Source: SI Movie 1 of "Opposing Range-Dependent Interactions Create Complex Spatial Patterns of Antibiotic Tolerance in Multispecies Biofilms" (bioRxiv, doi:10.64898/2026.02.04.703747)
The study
The authors grow Staphylococcus aureus next to Pseudomonas aeruginosa in microfluidic chambers and ask how compounds secreted by P. aeruginosa affect S. aureus tolerance to the antibiotic tobramycin.

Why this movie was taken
It is an example of the tolerance assay with wild-type P. aeruginosa (a strain lacking matrix production and motility). Left chamber: P. aeruginosa; right chamber: S. aureus (MRSA USA300). Each is 50 × 50 × 0.8 µm, holds a cell monolayer, and opens outward into a flow channel; a row of pillars between them lets compounds but not cells through. After overnight growth, cells got 3 h of tobramycin (58 µg/mL, 64× MIC) with RADA, a red fluorescent D-amino acid that stains the cell wall. The movie follows the return to fresh medium. Grey: phase contrast; magenta: RADA, which is diluted when cells grow and divide and kept when they do not. Methods give 6 min between images and 20–24 h of recovery; no clock or scale bar is visible. The caption says the left chamber is not shown, but both chambers appear here, so the match rests mainly on the file's label.

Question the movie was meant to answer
After the antibiotic is removed, do any S. aureus cells resume growth, and if so, when and where in the chamber?

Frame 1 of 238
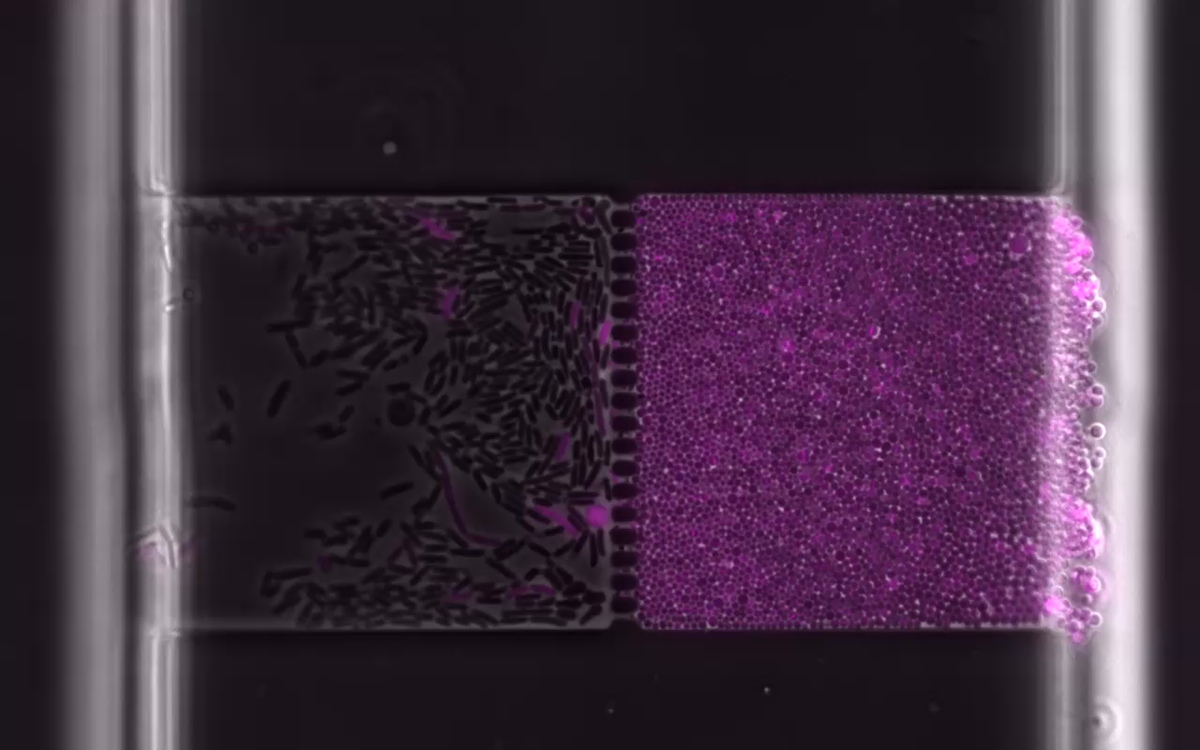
Two species share diffusible chemistry here but not space: *S. aureus* cocci fill one chamber as a tightly packed monolayer, and *P. aeruginosa* rods occupy the other, behind pillars that pass only compounds. Each population is fed from its own channel, so nutrients probably fall with depth, while *P. aeruginosa* secretions should be strongest beside the pillars.

Tobramycin binds the ribosome and corrupts translation, and its uptake needs the proton-motive force that respiration sustains. In other work *P. aeruginosa* acts in both directions: HQNO blocks *S. aureus* respiration and keeps the drug out, whereas rhamnolipids let it in without that force and increase killing (PMC5720819). Being close to the pillars could therefore protect or endanger a coccus; the movie does not measure uptake. Recovery will test which cocci survived: dividing cells should dilute their RADA-marked wall, while arrested or dead cells keep it.

Now nearly every coccus carries RADA, without an obvious dark, growing patch. Signal is strongest in clumps at the channel mouth, perhaps from more wall incorporation there or simply from stacked cells. Label shows that wall was marked during treatment, not that a cell is alive. The rods are mostly weakly labelled, with a few bright ones, and they are sparse toward their channel, consistent with lysis or washout during treatment. One frame cannot separate survivors from corpses in either species.

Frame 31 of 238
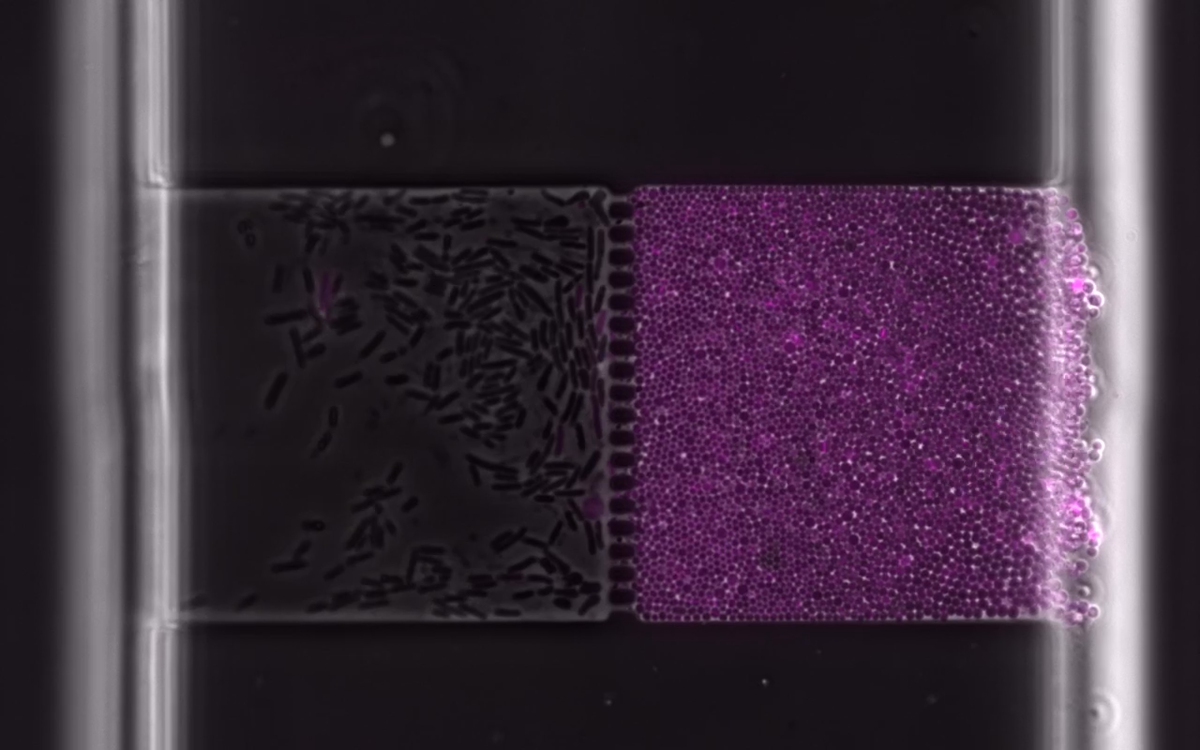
Most *S. aureus* have not resumed growth after roughly 3 h in fresh medium, assuming 6 min per frame. The cocci keep their packing and their RADA, with no broad outward push toward the channel. Their slight, general dimming fits bleaching or slow wall turnover better than division, which should dilute label in local lineages. Tobramycin damage probably persists after washout, because miscoded proteins and poisoned ribosomes must be replaced before growth restarts.

One or two patches only a few cells wide now look RADA-poor in the chamber interior, nearer the pillars than the mouth. They could be the first regrowing survivors, but local lysis would also remove label; only expansion will distinguish these.

Strongly labelled clumps at the mouth have partly detached, so that loss reports washout rather than recovery. *P. aeruginosa* also thins: these non-motile rods shift passively, one labelled group moving toward its channel, and gaps widen without refilling. Rod loss or lysis therefore outweighs any regrowth.

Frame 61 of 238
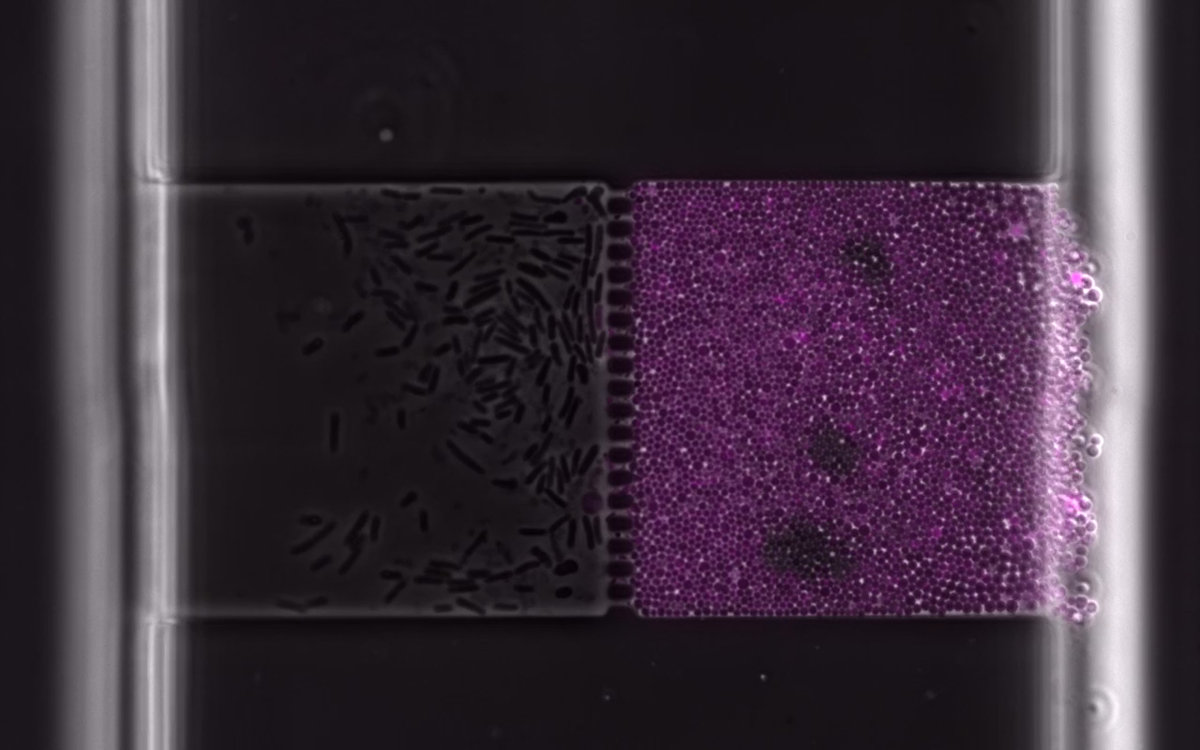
Rare *S. aureus* survivors have resumed growth: the RADA-poor patches are expanding and remain packed with intact cocci, so dilution by division explains them and local lysis does not. The lower patch leads, the middle one follows, and a third emerges nearer the opposite side wall soon after frame 31. The largest grows from a few cells to about sixty in 3 h, roughly one doubling every 40–45 min. Staggered starts probably reflect how long each founder took to replace tobramycin-damaged proteins and ribosomes.

The patches extend toward the mouth as they widen, because new cells push packed, still-labelled neighbours toward the only exit.

The founders first show about 16, 21 and 26 µm from the pillars in a chamber 50 µm deep, so they lie from one third to one half of the way toward the mouth. Interior cells may have respired less and imported less drug, through nutrient or oxygen limitation or HQNO, while cocci beside the pillars may have met more rhamnolipid, which promotes tobramycin entry in other work (PMC5720819). Three founders cannot separate these.

*P. aeruginosa* keeps thinning without regrowth: its labelled group disappears, and a few swollen, rounded rods sit near the pillars, suggesting envelope damage.

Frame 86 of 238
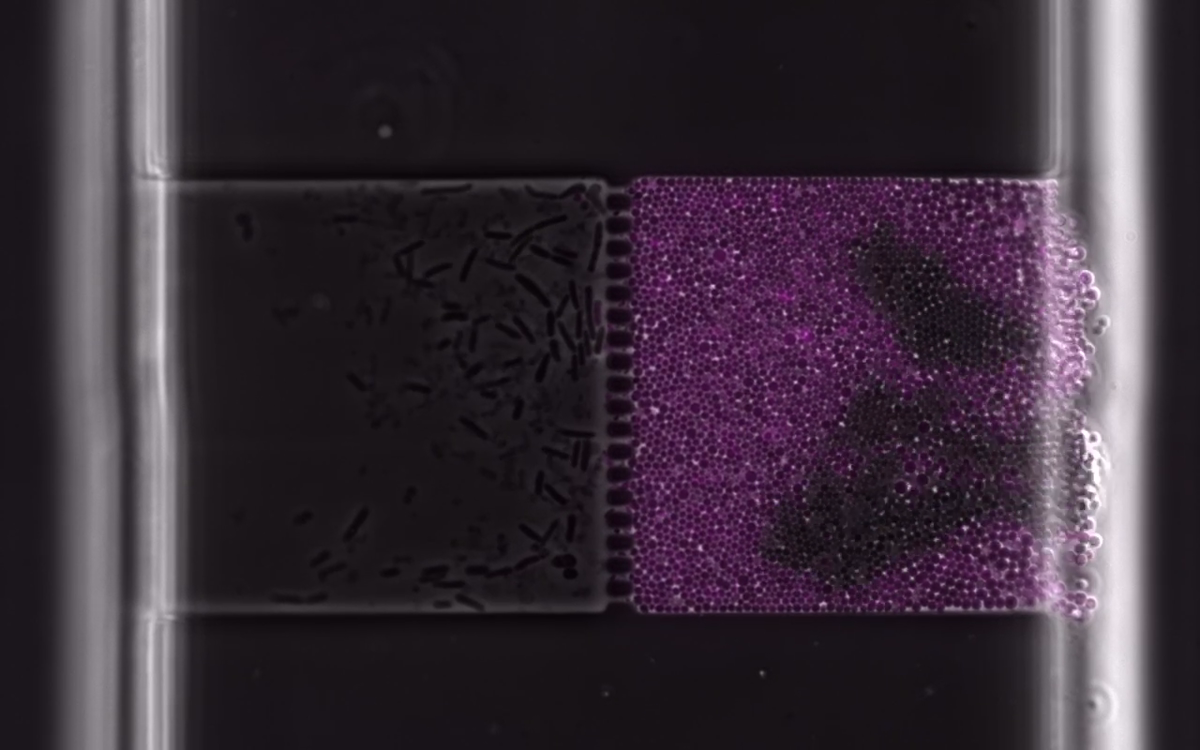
The three *S. aureus* survivor lineages now grow freely, and their expansion is clearing the chamber of its non-growing neighbours. The upper lineage occupies roughly twelve times its earlier area after 2.5 h, about three and a half doublings or one every 40–45 min, so the survivors show no obvious lingering slowdown. Their trailing edges barely move while their fronts stretch toward the mouth: cells yield only toward the open end. The middle and lower lineages converge, reach the mouth around frames 78–82, and enclose stranded labelled cocci. A labelled clump at the mouth then disappears, probably pushed into the flow.

Cocci between these lineages and the pillars keep RADA and their packing, and no clear new founder appears. Regrowth therefore spreads by descent from a few survivors rather than by general reawakening.

Many *P. aeruginosa* rods fade into pale ghosts where they lie, which favours delayed lysis over washout alone, probably from tobramycin-damaged envelopes. Their secretion is probably falling too.

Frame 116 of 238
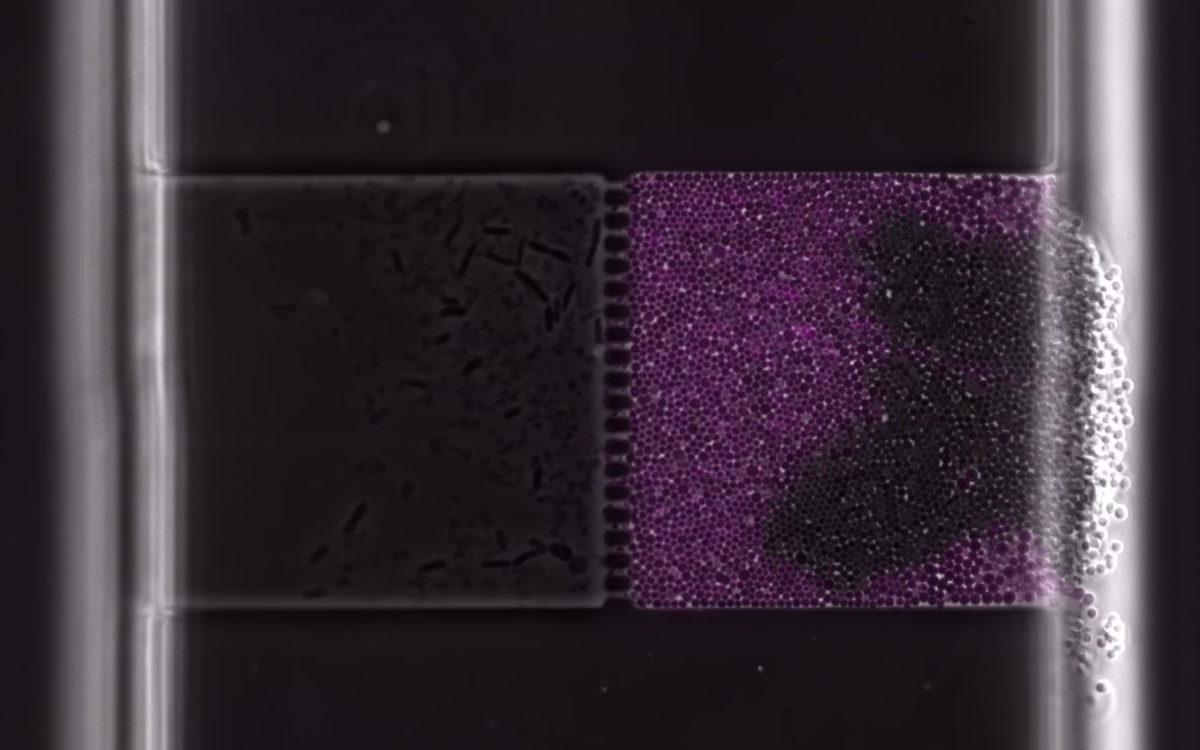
The three *S. aureus* survivor lineages have merged into one growing population that owns most of the mouth and exports its offspring into the channel. The upper lineage breaks through around frames 91–96, and the labelled strip between it and the middle lineage is squeezed and carried outward, nearly gone by frame 116. A thick bank of RADA-poor cocci replaces the labelled cells at the mouth, and some are shed along the channel. The cleared area grows by only about a third in 3 h, to roughly two fifths of the chamber, but this need not mean slower division: with the exit open, new cells leave instead of widening the patch.

Label-retaining cocci persist toward the pillars and in the mouth corners, where little flow of growing cells reaches them. The lower-corner cocci look larger than the regrowing ones, but most were already large by frame 31, so their size is mainly not a product of recovery. Labelled haze without cell outlines now lies between them, so some have probably lysed. No new founder appears by roughly 11.5 h, but dormancy and death remain indistinguishable.

Most remaining *P. aeruginosa* rods beside the pillars fade in place, further supporting delayed lysis; no regrowth is visible.

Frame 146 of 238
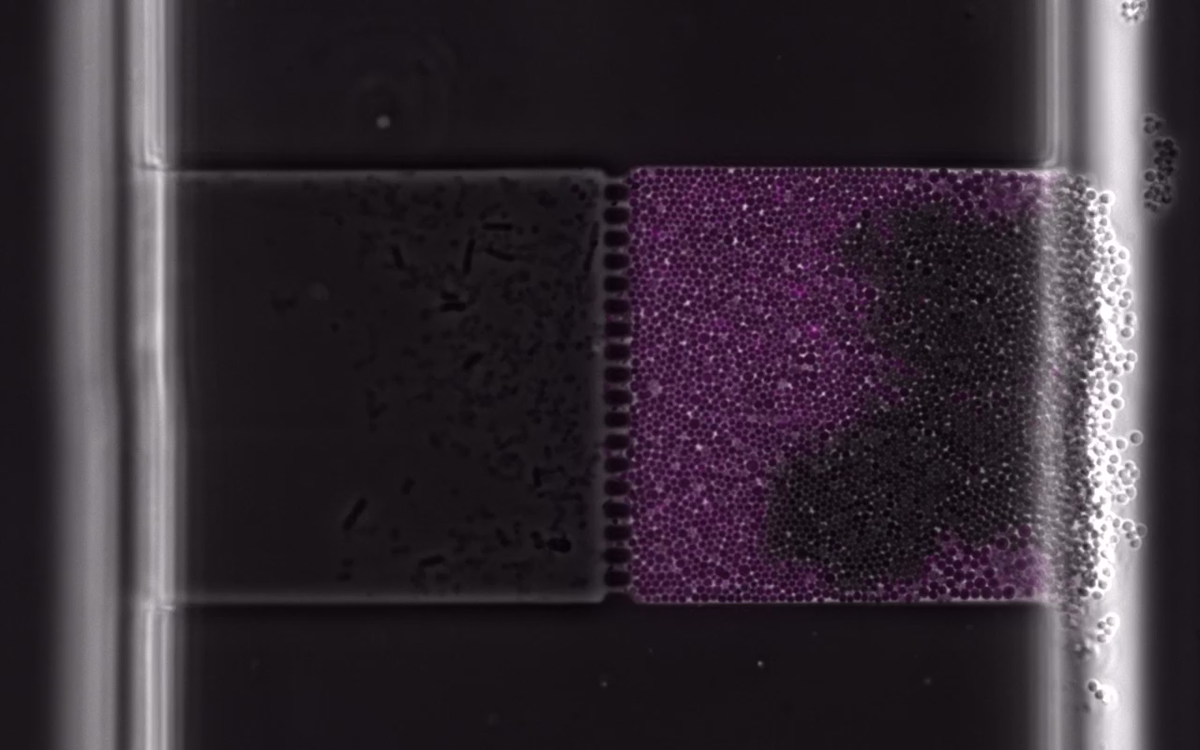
The regrowing *S. aureus* population has reached a near-steady state, in which new cocci replace those lost to the channel instead of claiming much more of the chamber. Over about 3 h its inner boundary scarcely moves and the bank at the mouth stays similarly thick. The interior still flows, because stranded labelled cocci, including those from the strip between the upper and middle lineages, are largely carried out. A stable area therefore reflects export balancing division, not renewed arrest.

RADA-poor clusters appear and rearrange on the far side of the channel. They sit upstream of this mouth, judging by the shed cells trailing the other way, so they more likely arrived from elsewhere along the channel than from these lineages; they may keep dividing there. Labelled cocci toward the pillars remain jammed with no exit of their own, while the lower corner pocket shrinks slightly as its edge is eroded. No new founder is evident by roughly 14.5 h, so any surviving dormant cells are not being roused by growing neighbours.

*P. aeruginosa* rods beside the pillars keep turning to ghosts in place, leaving few phase-dark cells and no regrowth.

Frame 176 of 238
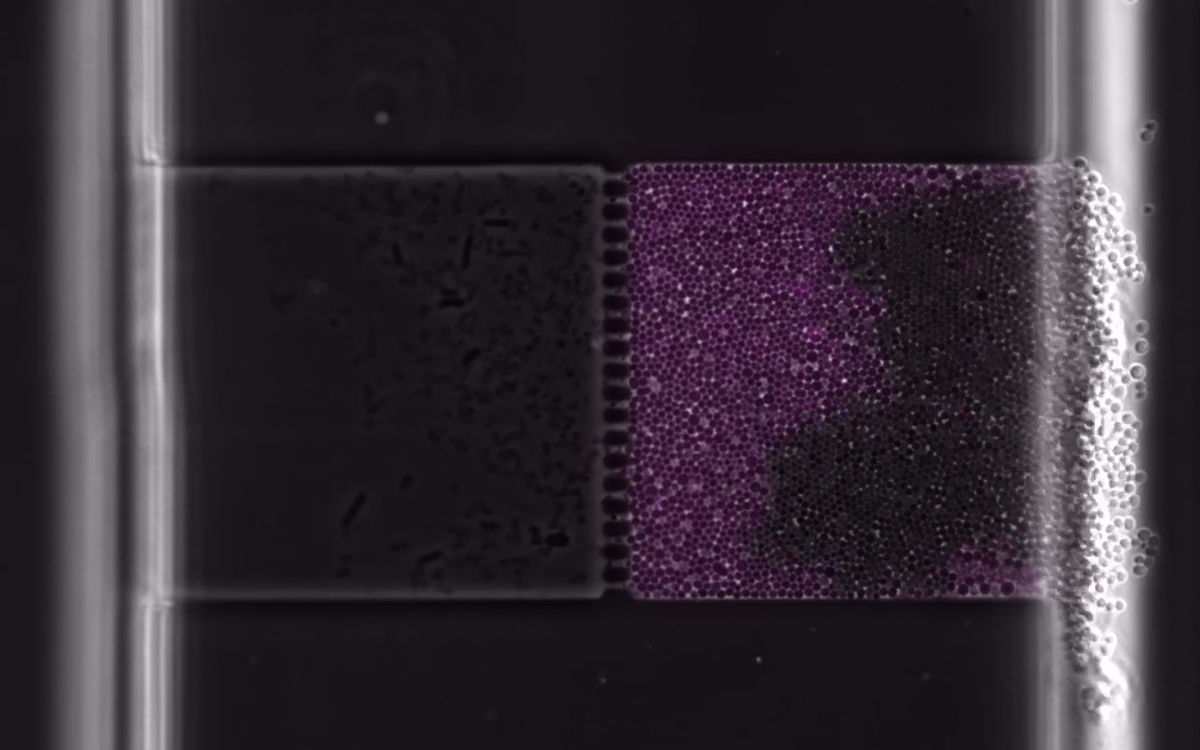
The regrowing *S. aureus* keep producing cells at steady state, and surplus descendants now build up in the channel. Over about 3 h their inner boundary shifts by no more than one or two cell widths, while the bank at the mouth becomes denser and extends along the channel wall well past the chamber's lower corner. The bank may also contain cells dividing in place; the movie does not separate that from supply. The cluster across the channel largely disappears, so attachment there was temporary.

Growing cells mainly wear away their neighbours at the sides: the labelled strip along the upper side wall and the lower corner pocket each lose about half their area, the latter as the lower lineage reaches the side wall. The labelled wedge between the lobes retreats slightly, and isolated labelled cocci sit within the RADA-poor flow. The corner's remaining cocci stay large and labelled; a few seem to have swelled slightly more, but without dividing, which does not show active wall growth.

By roughly 17.5 h no new founder appears among the jammed cocci near the pillars. *P. aeruginosa* loses a few more phase-dark cells and shows no regrowth.

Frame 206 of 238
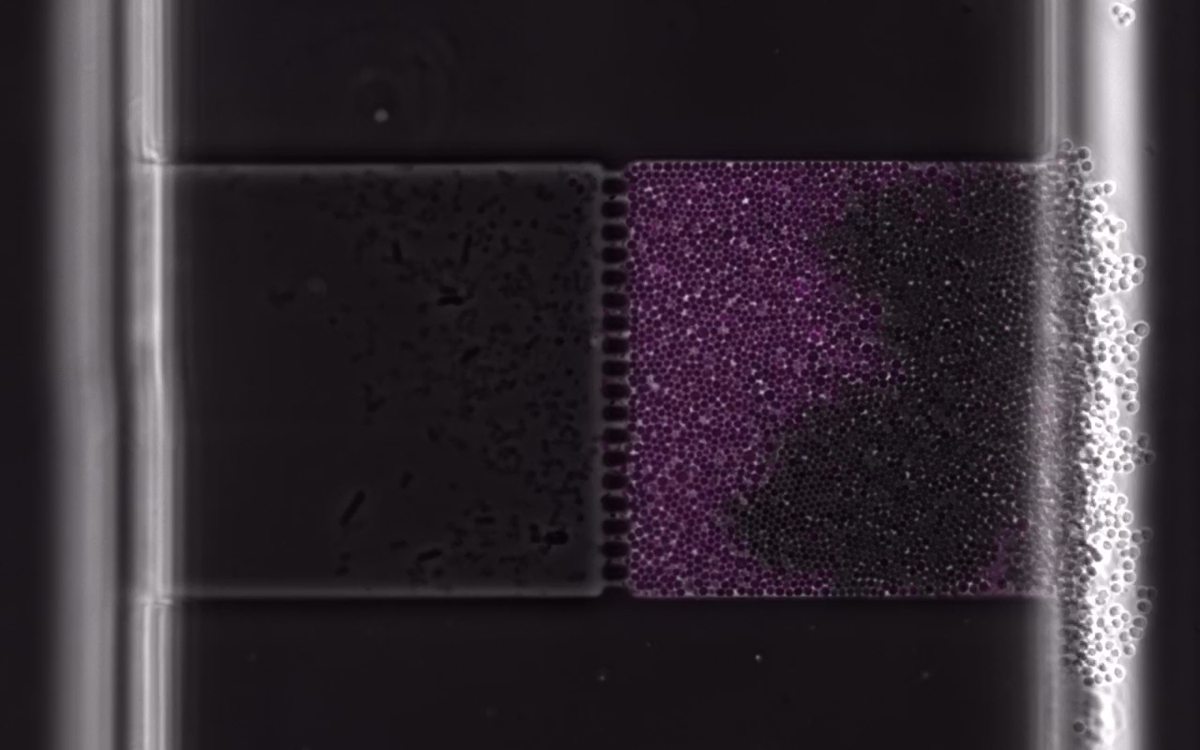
The *S. aureus* survivors still divide and export offspring, but their steady state is incomplete: the lower lineage now gains ground toward the pillars. Its inner edge advances gradually by roughly four cell widths over about 3 h, while the upper edge moves little. The nearly fixed inner boundary I described earlier was therefore only temporary. Growing cells probably compress or dislodge their labelled neighbours, although shrinkage, lysis or renewed division of cells at the edge could also contribute. Because the new RADA-poor area stays joined to the existing lineage, there is no evidence of a separate awakening by roughly 20.5 h.

The lower mouth-corner pocket shrinks further, losing many enlarged, labelled cocci as growing cells displace them toward the channel. The downstream bank repeatedly reshapes and ends slightly looser, indicating that shedding rivals supply there.

A few more *P. aeruginosa* rods fade in place, without regrowth. The persistent dark rods do not lengthen or divide, so retaining their contents does not mean they have recovered.

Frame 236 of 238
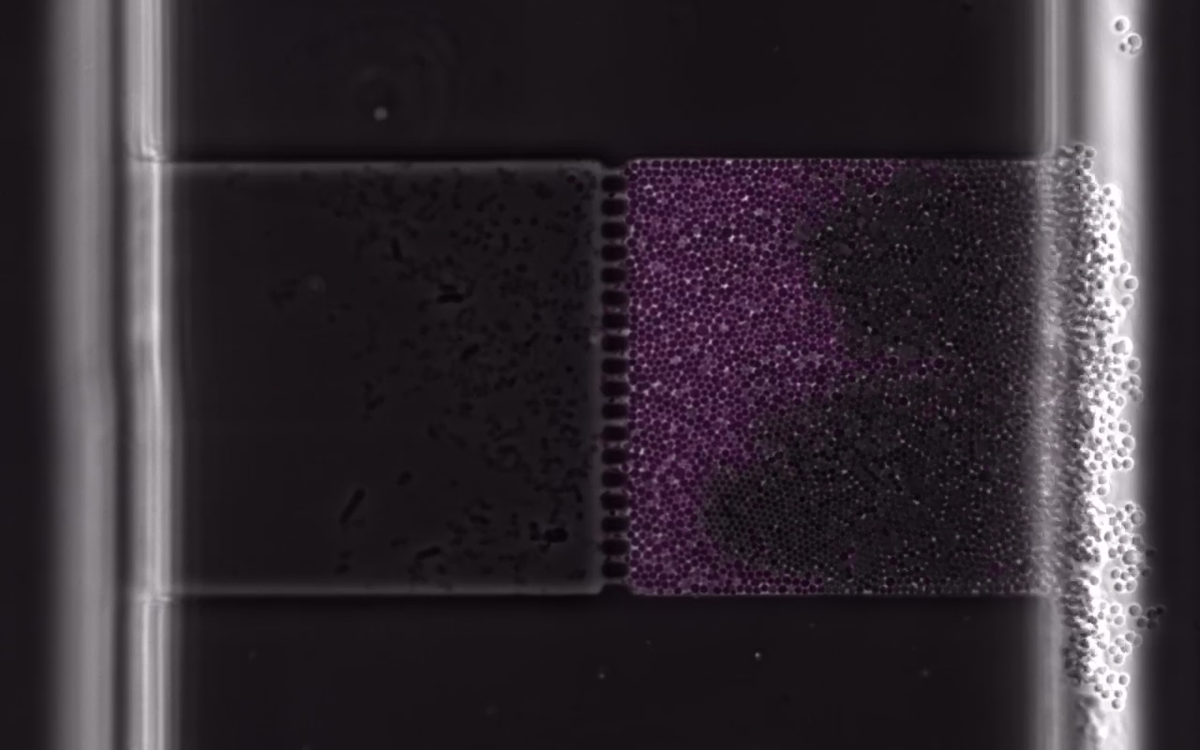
The *S. aureus* survivors now push deeper on both fronts and drain the non-growing cocci trapped between them. Over about 3 h the upper and lower inner edges advance by roughly 2 and 3 µm, about two to four cell widths, toward the pillars. Meanwhile the labelled wedge between the lobes narrows and is drawn into a thin streak pointing at the mouth, probably because growing cells squeeze it from both sides and their outward flow drags it along. Cocci beside the wedge are therefore not fully jammed, as I had suggested. The labelled strip along the upper side wall shortens, and the last of the lower corner pocket goes.

By roughly 23.5 h no new founder has appeared, including beside the pillars. Regrowth thus traces to three early sites among perhaps 2,500–2,800 cocci. The cocci still labelled could be dead or deeply dormant, and later awakenings inside the cleared area would be hidden.

*P. aeruginosa* is essentially unchanged: the last dark rods neither lengthen nor divide.

